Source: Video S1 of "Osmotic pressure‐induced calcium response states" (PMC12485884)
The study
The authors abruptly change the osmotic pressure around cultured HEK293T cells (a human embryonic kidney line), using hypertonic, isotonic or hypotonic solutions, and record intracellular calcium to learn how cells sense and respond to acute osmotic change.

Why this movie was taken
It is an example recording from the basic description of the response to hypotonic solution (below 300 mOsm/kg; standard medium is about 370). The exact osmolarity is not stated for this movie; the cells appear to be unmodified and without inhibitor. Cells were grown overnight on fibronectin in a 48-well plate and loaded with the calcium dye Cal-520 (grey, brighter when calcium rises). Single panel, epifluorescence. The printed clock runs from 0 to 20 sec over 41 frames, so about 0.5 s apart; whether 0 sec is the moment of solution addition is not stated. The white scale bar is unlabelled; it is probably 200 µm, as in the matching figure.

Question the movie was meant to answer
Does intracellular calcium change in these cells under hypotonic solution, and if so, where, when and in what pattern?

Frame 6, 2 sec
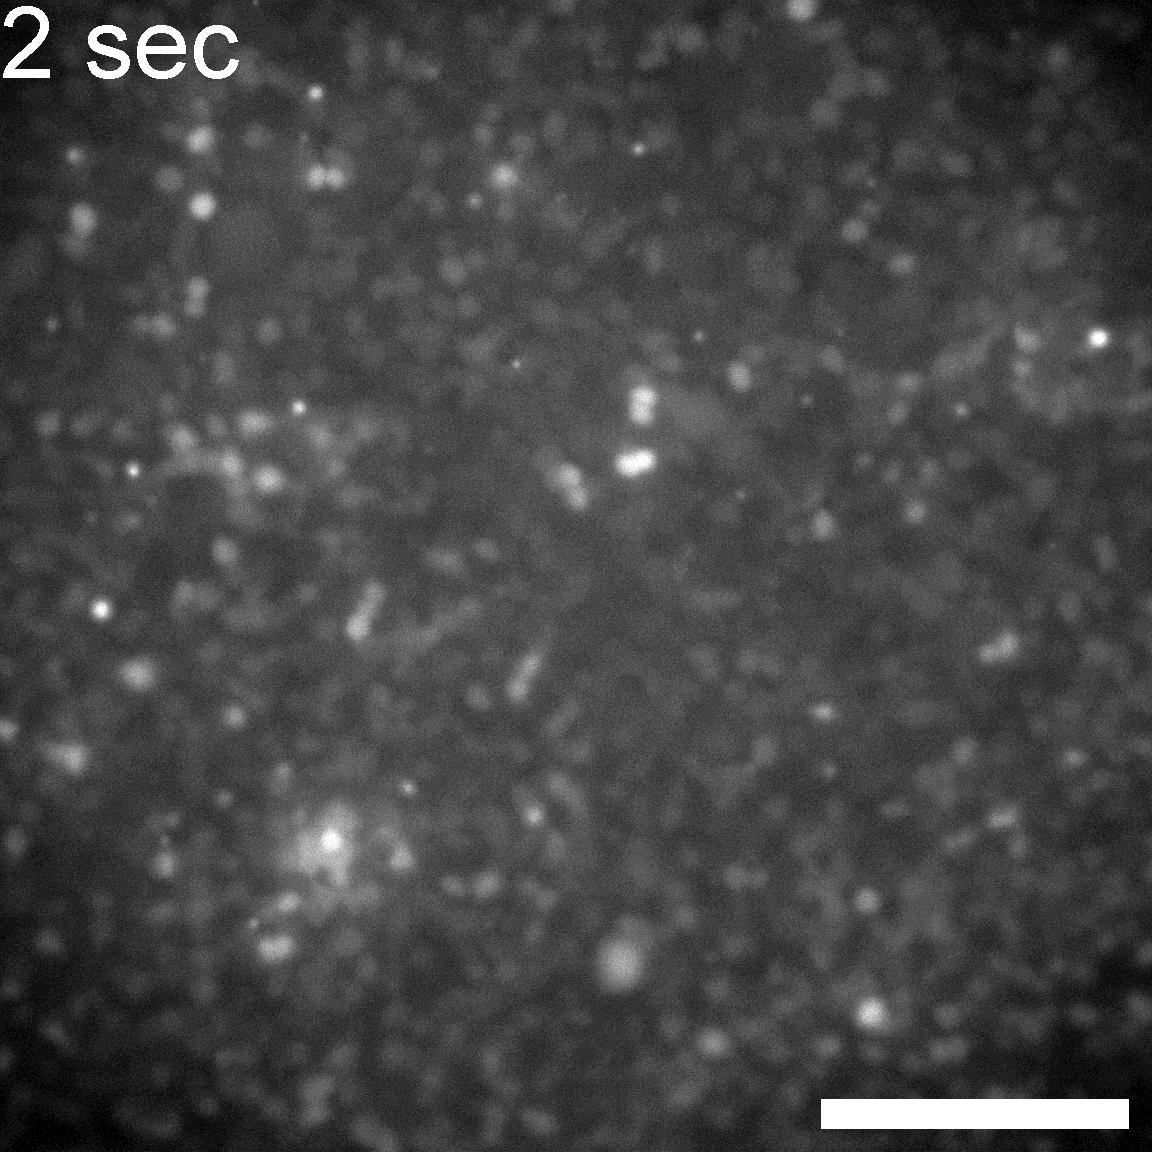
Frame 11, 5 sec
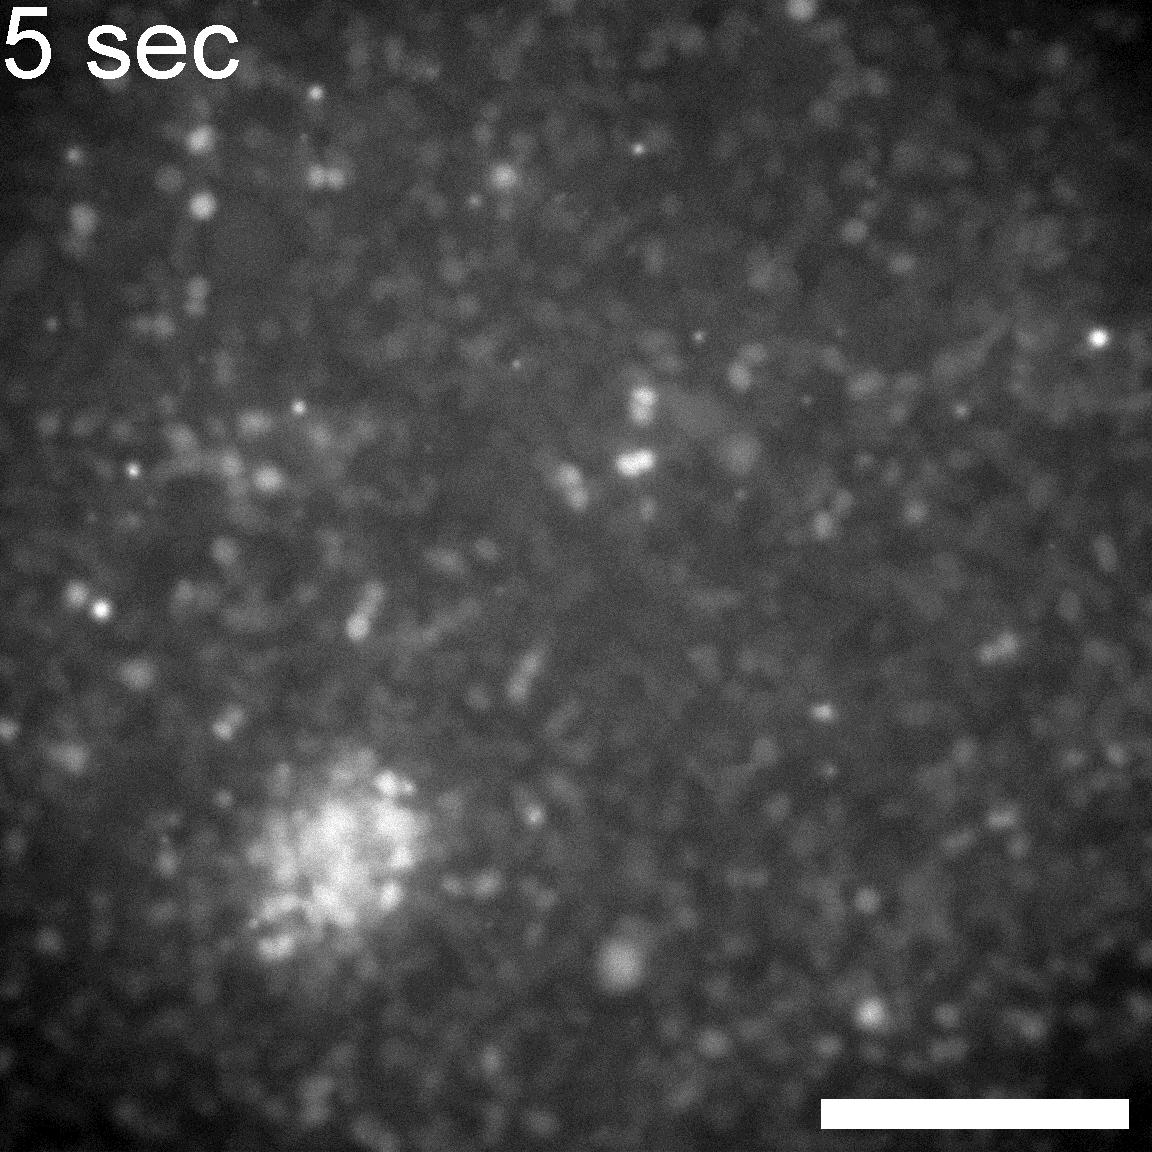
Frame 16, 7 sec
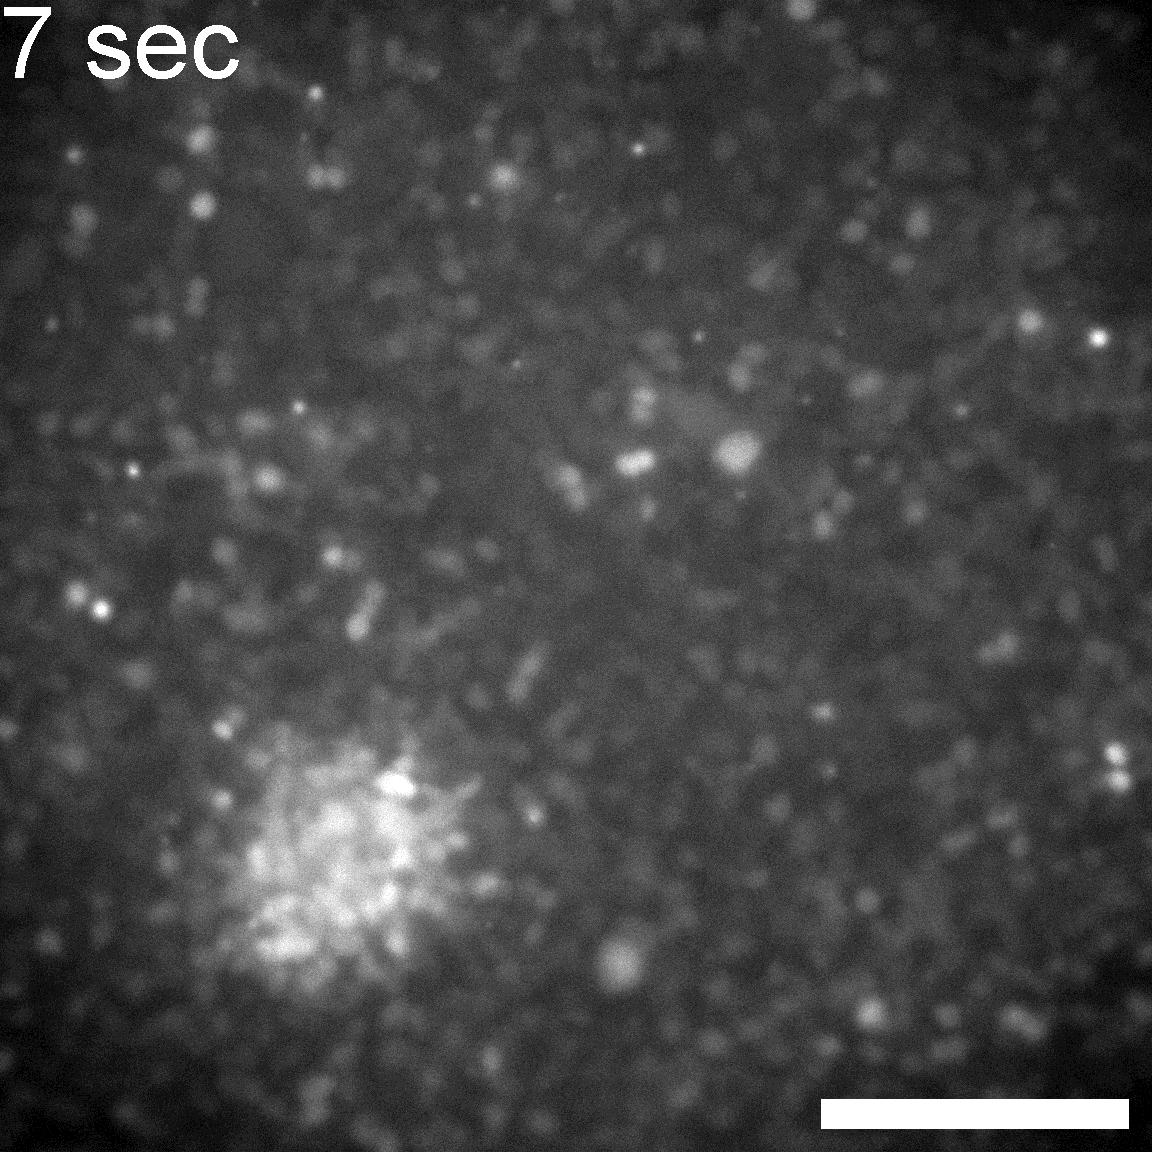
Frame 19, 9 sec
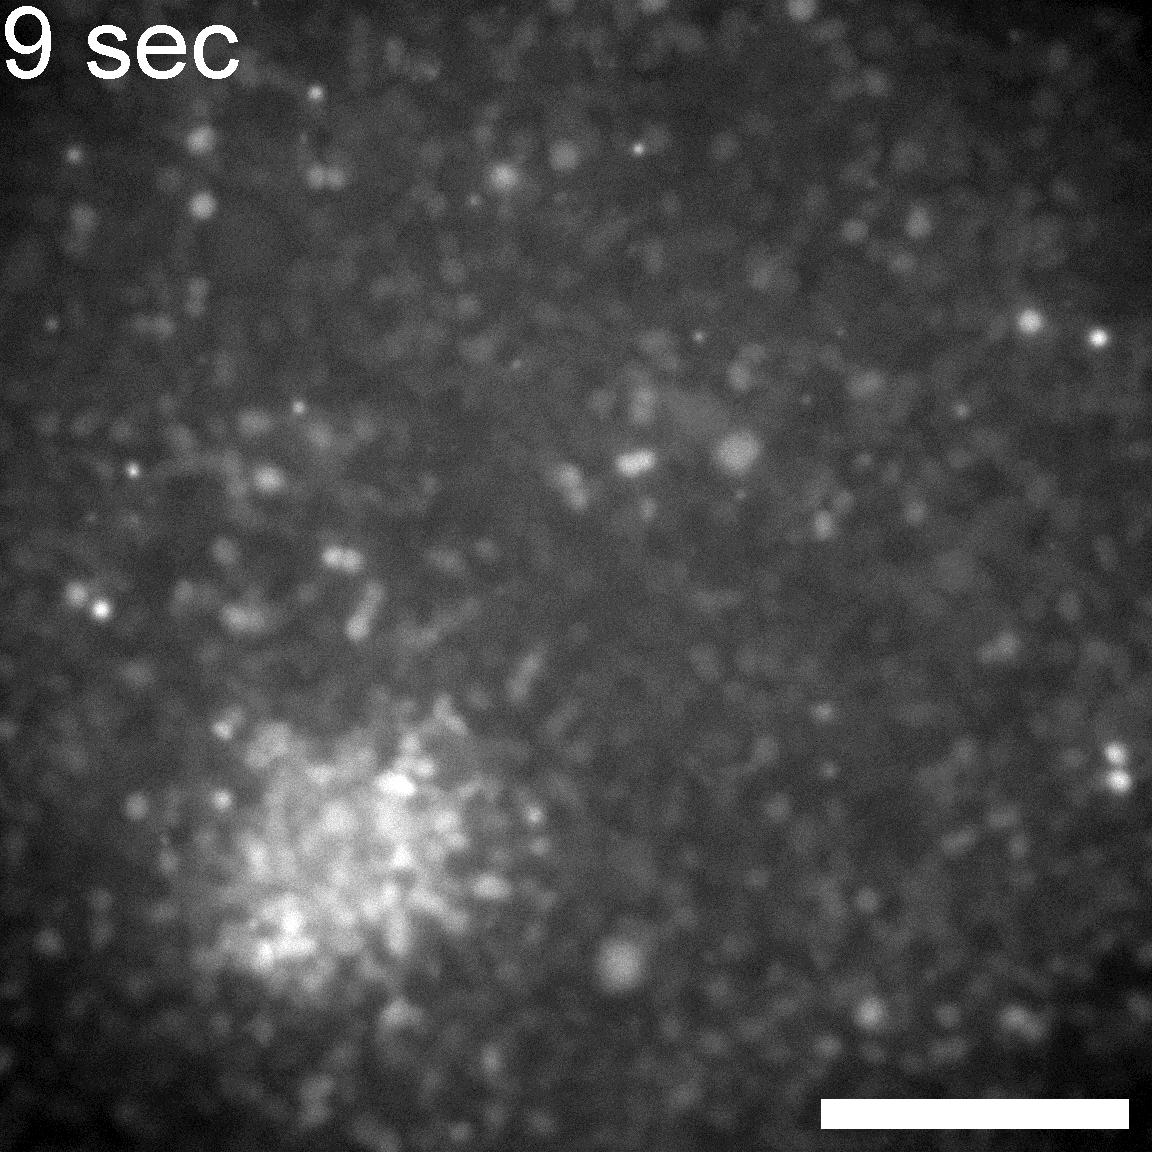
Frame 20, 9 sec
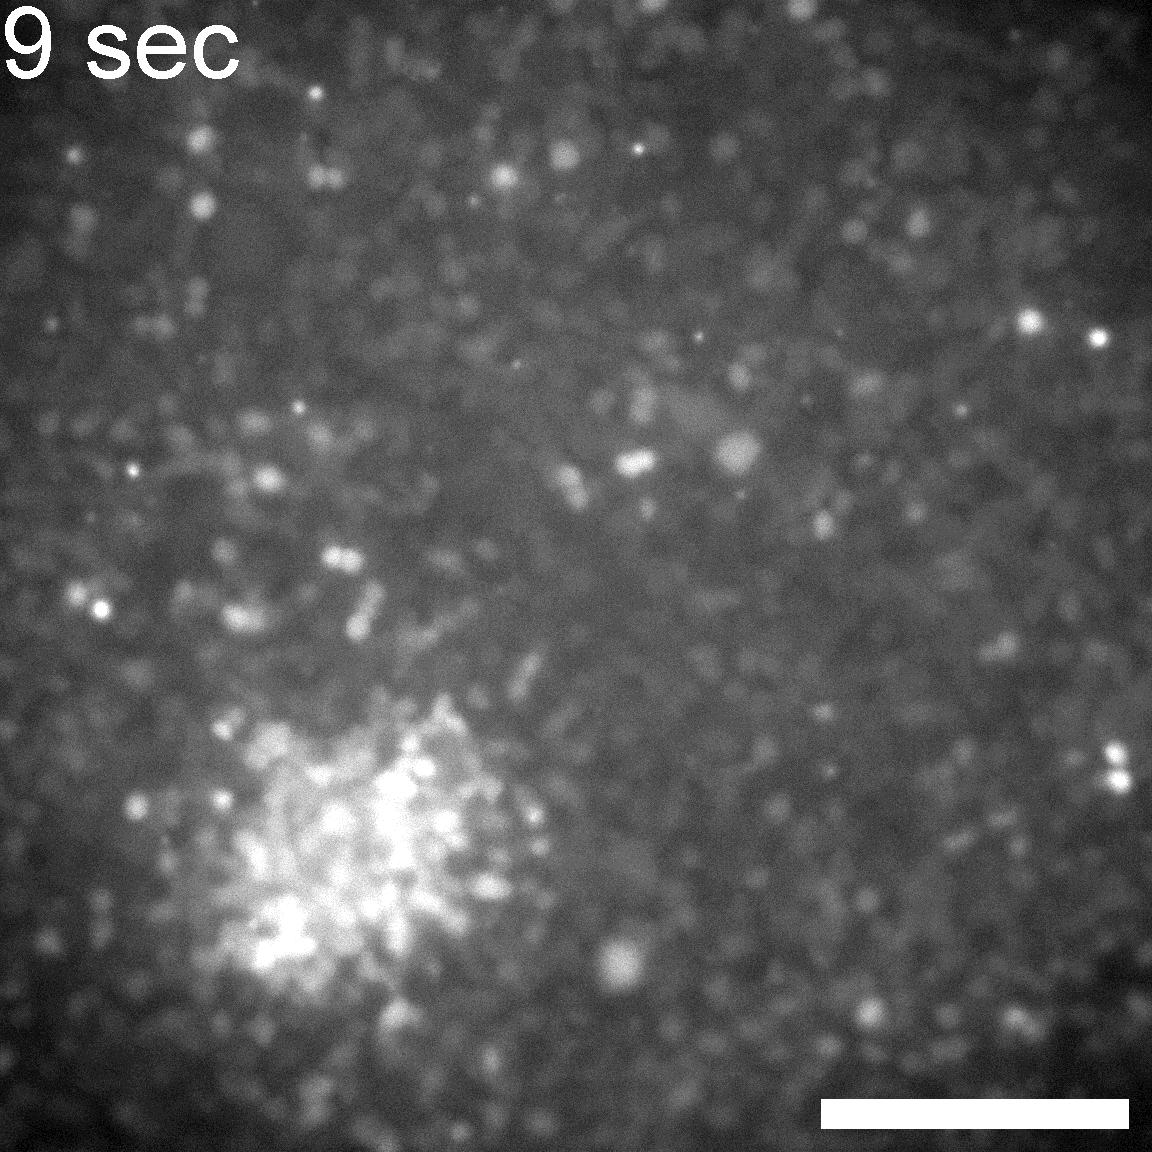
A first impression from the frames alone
Calcium rises as one focal, near-radial multicellular wave, not as a uniform swelling response. Frames: Cal-520 rises first in cells touching one body at about 1 sec, then in successively more distant cells on all sides, reaching about 300 µm across if the bar is 200 µm. Most of the sheet never visibly responds. Knowledge: dilute medium should reach and swell all cells similarly. Inference: the visible response is organised by intercellular signalling from one focus, so swelling may set the chance of ignition rather than directly raise calcium in every cell. A field average would hide this.

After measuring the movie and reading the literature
One calcium wave spreads from one spot
In this one movie of a kidney-line cell sheet in dilute solution, calcium rose first beside one bright spot and spread outward from cell to cell to about 160-180 µm in 20 seconds, while 358 of 393 cells farther than 260 µm showed no clear rise; the source paper already reports this as its "one-core wave".

The observation holds for the one wave in this one movie. Calcium rises first beside a compact bright body and spreads outward: 26 µm at 2.5 s, 110 at 9.5 s, 169 at 20 s after brightness correction. Clear rises occur in 63 of 65 cells at 10-110 µm, 21 of 43 at 160-200 µm and 35 of 393 beyond 260 µm, the far ones in no spatial order. Of 171 cells at 14-200 µm, 139 respond, and onset follows distance (rho 0.75; shuffles reach 0.29). Two corrections: the rise starts on the left and lower left and is on all sides about a second later, and its early centre lies 14-16 µm from the body, so the body may not be the source.

Measurements against a clean reading: the upward sector shows weak order (rho 0.32, n=25), and arbitrary centres elsewhere reach 0.86, though their 95th percentile is 0.56. The claim therefore rests on the contiguous expanding patch together with the ordering. At frame 20 the whole field brightens and relaxes; quiet cells and corners do the same and the front does not jump, so it does not make the wave.

Mechanism is untested here. Ordered, centred spread is best explained by intercellular signalling from one ignition. That swelling sets the chance of ignition is the paper's evidence, not the movie's: Fig 2B shows waves in no trial at 330 mOsm or above, half at 300 and all at 200, but about 62% at 270 and 120, a value that ten trials cannot give.

The paper already reports the core finding. It names a one-core wave, cites this video, shows a matching field at 200 mOsm, gives 12.3 µm/s and proposes RyR2 release with connexin-43 spread; my onset estimate is 13.5-15.8 µm/s. New here are only the onset statistics and responder counts.

The carrier stays open. No ATP or P2 test is in the inhibitor table, and scattered cells still brighten under Gap27. Elsewhere, hypotonic shock lyses single A549 cells, and astrocyte waves use gap junctions near and ATP farther out. Dimming of the focal body is not evidence of lysis: 21 of 26 distant bright bodies lost at least half their contrast by the end, and none ignited. Diffusive slowing is threshold-dependent and undecided.

Verdict: real, already published. The useful next test is apyrase or P2Y block at 200 mOsm, with a membrane-integrity dye at the foci.

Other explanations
1. ATP from a leaking or burst cell carrying a substantial part (about 30%). FOR: focal origin at a compact saturated body that dims as the wave starts; lysis of single fragile cells in hypotonic shock is known in A549; P2 block untested. AGAINST: dimming is common. Of 26 bright bodies at least 230 µm away, 9 lost half their contrast by frame 19 and 21 by frame 41, yet 0 of 26 had surroundings rising >30; 8 of 26 dimmed more than the core by frame 19, 4 by frame 41 (the core is saturated early, so its early loss is understated). The authors report waves with PLC and IP3-receptor inhibitors.
2. Solution front reaching cells in turn (<3%): expected to sweep across the field; this expands from an interior point and stops. Not tested with a flow marker.
3. Independent swelling responses clustering by chance (<2%): shuffles at most 0.29, and near-complete response within 110 µm (63 of 65) against 35 of 393 far away.
4. Lamp, focus or scatter artefact (<2% for the wave): the frame-20 step and blur are real, but cells peak in sequence and the front is continuous.
5. Spontaneous or handling-induced wave unrelated to osmolarity (about 15% for this movie): no control in it; Fig 2B speaks against it, with the trial-count problem above.

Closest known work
Nearest: PMC12485884 (opened, the source): same movie, same claim, plus dose, inhibitors and knockdown. Left as new: only onset-distance statistics and responder counts for this one wave.
PMC5640625 (opened, passages): touched astrocytes; waves spread near by gap junctions and farther by ATP diffusion, transient-component speed 9.3 ± 1.6 µm/s; different cells and a mechanical trigger.
PMC8307140 (opened, passages): hypotonic shock lyses single fragile A549 cells, giving ATP bursts; ATP imaged, not a calcium wave.
PMC11774906 (opened, passages): hypotonic stress gives intermittent ATP release from scattered primary mammary cells; other cells, ATP imaged.
PMC2857883 (opened, passages): injury waves in A549 depend on ATP and not on gap junctions; different trigger.
PMC13738708 (abstract opening only): laser-injury endothelial wave stopping 197 µm from the wound.

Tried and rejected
Focal body as a bursting cell, from its dimming: rejected as evidence; 9 of 26 distant bodies lost half their contrast by frame 19 and 21 of 26 by frame 41, none igniting.
Diffusion-like slowing: squared radius fits a line slightly better (R2 0.975-0.989 vs 0.945-0.963 at thresholds 30 and 20), but per-cell onsets do not slow and a power-law fit was unconstrained. Undecided.
Splice or time gap at frames 19-20: brightness steps, but the front goes 104 to 110 µm with no shift. A lamp or exposure change is a guess.
Early cells as proof of an extracellular messenger: 14 of 117 fire more than 3 s ahead, but far cells fire at random too.
Rank correlation alone as proof of a wave: other centres can reach 0.86, so not used alone.
A check's radial analysis failed (centre undefined) and was redone; a check stopped at its speed fit, redone in a check.

